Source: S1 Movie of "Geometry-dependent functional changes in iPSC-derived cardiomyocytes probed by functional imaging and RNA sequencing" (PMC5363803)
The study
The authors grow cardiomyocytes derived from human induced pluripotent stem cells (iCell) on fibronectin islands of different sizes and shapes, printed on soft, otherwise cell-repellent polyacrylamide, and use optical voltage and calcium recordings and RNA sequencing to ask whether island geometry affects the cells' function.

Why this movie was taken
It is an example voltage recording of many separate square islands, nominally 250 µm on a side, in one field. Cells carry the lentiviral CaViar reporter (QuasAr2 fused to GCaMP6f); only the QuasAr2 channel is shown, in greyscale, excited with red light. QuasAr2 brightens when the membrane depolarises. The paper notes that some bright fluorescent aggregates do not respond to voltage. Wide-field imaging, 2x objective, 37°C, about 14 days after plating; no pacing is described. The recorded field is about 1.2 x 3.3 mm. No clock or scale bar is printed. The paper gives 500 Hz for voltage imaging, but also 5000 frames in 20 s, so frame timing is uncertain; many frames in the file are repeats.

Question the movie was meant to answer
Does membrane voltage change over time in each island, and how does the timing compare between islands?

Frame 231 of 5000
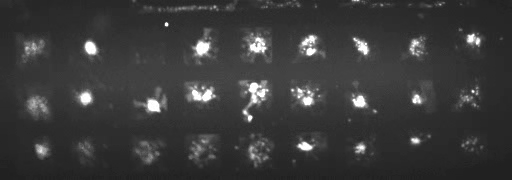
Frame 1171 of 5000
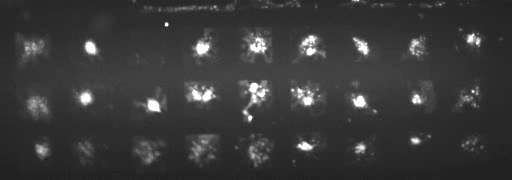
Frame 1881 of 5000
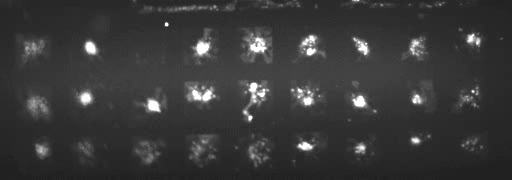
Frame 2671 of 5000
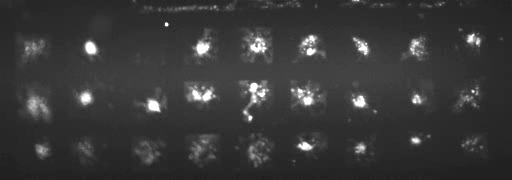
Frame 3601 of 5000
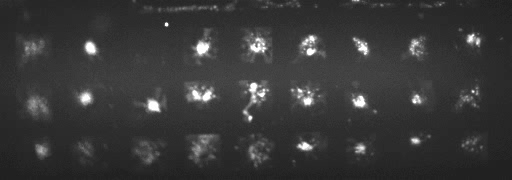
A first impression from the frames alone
Several surviving islands speed up gradually and by unequal amounts. The notes give about 258 to 220 frames for the top-row second, 174 to 144 for the top-row fifth, and 245, 236, 232 and then 217 for the middle-row fourth. The middle-row fifth and sixth shorten by 15-20%, while the bottom-row fifth stays near 220. The middle-row first appears to shorten only by a few percent, read by eye from the kymograph. One shared drift should change all islands similarly, so local light dose, warming, or tissue-specific sensitivity may contribute. Established knowledge: warming speeds pacemaking. Inference: the bottom-row third could be the extreme of this trend rather than a separate failure.

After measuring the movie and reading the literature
Many heart-cell islands speed up during filming
In one short voltage recording, 13 of 17 beating islands of human heart cells in the two better-lit rows sped up by 3 to 26% and 0 of 8 intact islands in the dim row did, but whether the imaging light caused this could not be tested.

First, what is missing. The cause could not be tested: there is no light-dose series, no usable no-laser control, no thermometer and no second voltage field. One available test, whether local background light predicts the change within the two upper rows, came out negative (17 islands, rho -0.21, p=0.42).

What is seen is solid. The first reader reported that several islands of cardiomyocytes beat progressively faster in one voltage movie, by unequal amounts. I extracted a trace per island and fitted every interval. The five named islands change by -26, -12, -9, -23 and -20%; bottom fifth changes by -2% and middle first by -3.5%. By permutation with false-discovery control, 14 of 25 islands change: 13 speed up and one slows. The 13 are 6 of 8 in the top row and 7 of 9 in the middle row; 0 of 8 in the bottom row. The changes are far from equal. All islands share one clock, so frame timing cannot explain it.

Action potentials narrow too, beyond two standard errors in 13 of 17 upper-row islands and 0 of 8 bottom-row islands, even when each beat is normalised. The two lists overlap but are not the same.

Across all 25 islands the change follows the background-light map and reporter brightness. But the light relation rests largely on the bottom row against the rest; four upper-row islands do not significantly speed up, three of them well lit; the weakly lit top and middle ninth do; and brightness mixes light, expression and thickness. In the calcium movie of the same field the speed-up is absent. That fits an effect of the red light, but the flat islands also read about 10% slower there, and three islands stay fast after allowing for that.

I therefore put a red-light effect at about 50%, split evenly between warming and reporter-linked stress, and light-independent pacemaker drift at 35%. Irregular islands change more and middle fifth hops between two intervals, which favours drift. That bottom third is the extreme of the same trend is unproven: it moves the same way (-45%), but is dim and poorly lit.

The paper's figures I opened do not show this; its ten plotted traces look steady and do not align with this movie. The nearest paper opened shows warming speeds such cells; another cites little harm from long red illumination. What remains new is a counted drift in one field, of practical use to anyone measuring rate or action potential width this way.

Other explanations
Heat and photochemistry are two sub-mechanisms of the 50% above; neither is tested.

(a) Local warming, about 25%. FOR: warmer hiPSC-CM beat faster with variable slope (PMC10098744). AGAINST: heat should spread smoothly (inference), yet neighbours differ: top seventh -0.1% beside top eighth -13%; middle sixth -20% beside middle seventh -6%.

(b) Reporter-linked photochemistry or photostress, about 25%. FOR: brightness outperforms background in the joint fit. AGAINST: t is only about -2, brightness is confounded with light and tissue thickness, bottom third is dim, GCaMP brightness predicts less well (rho -0.42 and -0.27), and amplitude loss is only weakly related (rho 0.39, p=0.05).

(c) Spontaneous pacemaker drift or switching, independent of light, about 35%. FOR: middle fifth switches, top second is irregular, change tracks irregularity, 1 island slows. AGAINST: 13 of 14 significant changes share one sign and 0 of 8 bottom-row islands speed up.

(d) Whole-dish temperature or handling drift, about 10%. FOR: flat islands beat about 10% slower in S2 under the stated clocks. AGAINST: bottom row is flat within S1.

(e) Frame-timing or compression artefact, under 2%. AGAINST: one clock, unequal change.

Remainder: other causes, such as local position in the dish.

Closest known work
Nearest opened: PMC10098744 (passages). hiPSC-CM beat faster when warmed from 24 to 36C, with a slope that varies between samples. Same: direction and unequal sensitivity. Differs: controlled temperature, no imaging light.

PMC5673656 (passages): reporter expression did not alter beat rate; cites Dempsey et al. 2016 for 12% signal loss and AP-width variation within natural limits over 500 s of red light at 500 mW/mm2. Same: QuasAr2 and comparable red light. Differs, and speaks against a light effect. Dempsey was not found by search, so this is second-hand.

PMC8423911 (keyword search only, no match for heating or phototoxicity). Abstract openings only, not opened: PMC10797444, PMC9332902.

Left as new: only the count of unequal, simultaneous speed-ups with AP shortening in one QuasAr2 recording; its cause is not established.

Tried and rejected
Clock or repeated-frame artefact (rejected: unequal change, flat islands). Beat-to-beat noise (rejected for 14 of 25 by permutation; Theil-Sen agrees). Bleaching bias in AP width (rejected). Initial period as predictor (rho 0.27, p=0.19). Background light within the upper two rows (no relation; against the light explanation). S3 as a no-laser control (unusable). Matching Fig 2b/S4 traces to S1 by eye (failed).

